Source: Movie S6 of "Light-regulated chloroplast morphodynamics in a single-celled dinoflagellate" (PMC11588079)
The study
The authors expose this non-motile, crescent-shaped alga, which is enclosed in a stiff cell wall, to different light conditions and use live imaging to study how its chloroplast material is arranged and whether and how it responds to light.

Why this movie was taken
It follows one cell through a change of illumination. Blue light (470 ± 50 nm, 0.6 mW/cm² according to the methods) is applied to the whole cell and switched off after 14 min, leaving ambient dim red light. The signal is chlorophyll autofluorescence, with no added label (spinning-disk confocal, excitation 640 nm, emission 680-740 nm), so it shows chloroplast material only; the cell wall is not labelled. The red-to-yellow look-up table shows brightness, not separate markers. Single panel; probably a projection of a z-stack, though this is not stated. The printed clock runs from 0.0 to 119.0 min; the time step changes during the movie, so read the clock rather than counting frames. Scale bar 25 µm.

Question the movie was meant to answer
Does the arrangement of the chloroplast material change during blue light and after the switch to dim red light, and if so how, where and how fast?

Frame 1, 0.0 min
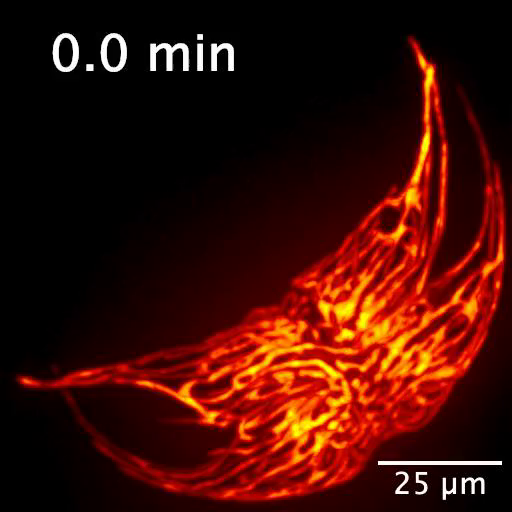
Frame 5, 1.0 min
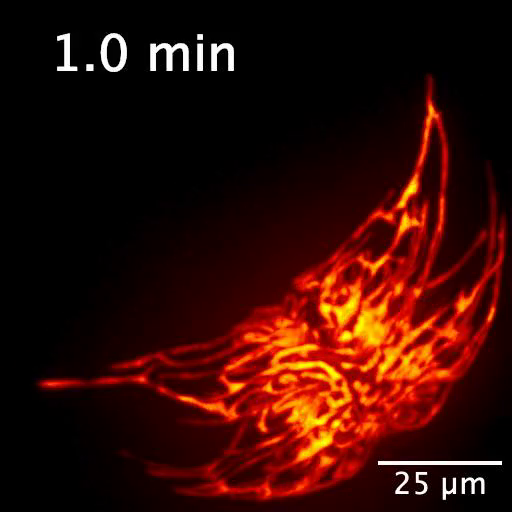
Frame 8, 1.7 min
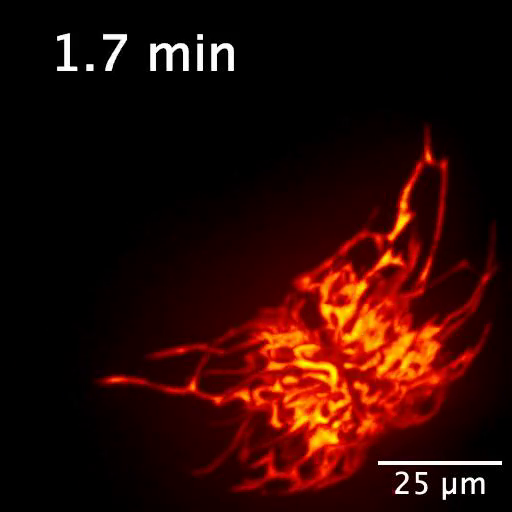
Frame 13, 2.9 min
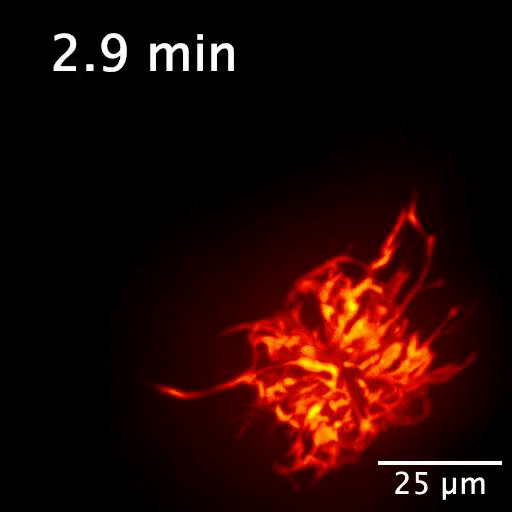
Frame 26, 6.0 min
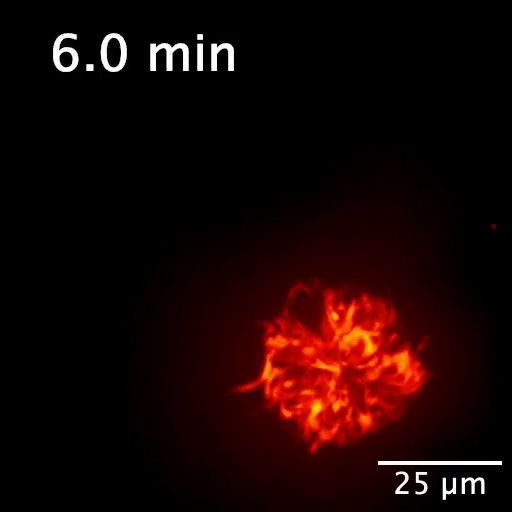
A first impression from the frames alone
The network retreats joined but regrows as free-ended fingers that later meet. Frames: during collapse, junctions and closed gaps slide inward while still connected. From about 20 min, outgrowth consists of many separate, mostly unbranched fingers with free ends. By about 66-90 min forks, loops and strand meetings are back. Inference: connections may be cut or absorbed during compaction and made again by tip-to-side contact, so the chloroplast material would change connectivity within two hours. Alternatively, thin bridges may persist unseen, or neighbouring fingers may overlap in projection.

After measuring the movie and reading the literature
Chloroplast net regrows as fingers that meet later
In one filmed cell of this alga, the net-shaped chloroplast shrank under blue light with some large meshes still closed, but grew back in dim red light first as separate fingers, one of which was followed as its free tip climbed beside its neighbour; whether the strands were truly cut and rejoined is untested.

What is missing comes first. To show that this chloroplast is rewired one needs 3D skeletons without gap closing and a continuity test such as photoconversion. Neither can be run on a 2D chlorophyll movie, and the one control that could be run, on display black level, partly went against the loop counts.

Pyrocystis lunula carries its chloroplast as a net. Blue light pulls it into a rosette and dim red light lets it spread. In this one cell the mesh at the upper horn stays closed from frame 1 to about frame 17 as it slides inward; closed meshes also retreat in 4 of 4 confocal recordings viewed. But several strands retreat with free ends, so the net does not go in wholly joined.

From 25 to 53 min the margin is a fringe of separate fingers. At equal outer strand length, large loops are fewer than in retreat (9.2 v 4.3; 6.4 v 2.3), while free tips are about equal (18.2 v 16.4; 12.6 v 13.8). Other measures disagree: at greater outer length the gap shrinks or reverses, whole-image loops near 525 µm are higher in regrowth, and strong clipping of retreat frames removes the excess. Frames 52-112 are shown with a raised black level that hides at least one thread.

The firmest evidence is one event after that level drops. A lone strand grows up the horn; a second follows about 20 µm behind, its free tip rising 8.7 µm in 5 min through near-black surroundings, then running beside the first and apparently converging with it. If the original apex join had been paid out intact, both strands should have emerged together. Of 3 horn approaches followed, 2 look like meetings and 1 is plainly an overlap. Contact is seen; fusion is untested.

The source paper analyses this same cell. Fig. 2E shows genus falling and recovering, and the text infers permanent connections 'without dynamic rewiring', blaming strand contact. Contact explains the ball well and the spaced fingers poorly. Equal totals do not prove equal links, and the published node tracking uses a contraction dataset. Plant work warns that plastid contact need not be fusion.

Verdict: a visible difference in route in one cell, apparently uncommented; an open challenge to the no-rewiring statement; no proof of cutting or fusion. The deposited Zenodo data are where to test the tracked horn join.

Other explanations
(a) Permanent connections, with loops only apparently lost because strands touch (authors' reading). For: similar genus before and after; junctions survive early retreat; whole-image loop counts at about 525 µm are no lower in regrowth. Against: at 30-55 min outer fingers are spaced apart, and the horn strand arrives with a free tip; equal totals do not show the same links. About 40%, including (b).
(b) Thin or chlorophyll-poor bridges below the display floor. For: raised black level in frames 52-112, hidden thread at frame 113, clipping retreat frames removes the excess. Against: the tracked tip is free after the black level drops. Chlorophyll cannot show chlorophyll-free envelope, so this is open.
(c) Apparent joins are overlaps in projection. For: 1 of 3 followed approaches is one (lower-left arc). Against: the two upper strands run parallel and share a knot. About 40% for any single apparent join.
(d) Old junctions stay in the rosette while only new protrusions are added. Compatible with everything seen; needs no cutting but still gives new outer contacts. About 30%, overlapping the best reading.
(e) Threshold or display artefact for the loop counts: about 30%; unlikely for the tracked tip.

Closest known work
Nearest, opened: PMC11588079 (source), same cell and same question, with recovery of genus and a no-rewiring inference. Left as new: the difference in route, the closed apex mesh going in against a free second tip coming out, and the point that equal genus cannot show that the same links persist. PMC4719081, opened at its fusion passages: plant plastid review; photoconversion did not support plastid fusion and the issue is controversial; same contact-versus-fusion problem, but separate plant plastids rather than one net joining itself. Not opened, search abstracts only: PMC10726010 (stromules and ER contacts), PMC6876568 (ER network fission and fusion). The older Pyrocystis diurnal work cited by the source (refs 39, 45) was not found in the searches and not read, so a prior description cannot be ruled out.

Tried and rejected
A check: skeletons found 0-3 loops even at frame 1, so they failed the visible positive control. A check: geodesic tips and holes; the mask missed visible horn strands and the closed apex mesh, so it failed too. A check: whole-image skeletons find loops, but the dense body dominates by overlap; they show similar free ends and, at about 525 µm, more loops in regrowth, which counts against the claim. A check: outer-only counts kept as the fairest available. A check: black-level control weakened them. The lower-left arc was rejected as a join. Tip positions from frame 119 on were dropped because the tracker lost the merging tip. The broad claim that free ends mark regrowth is rejected.

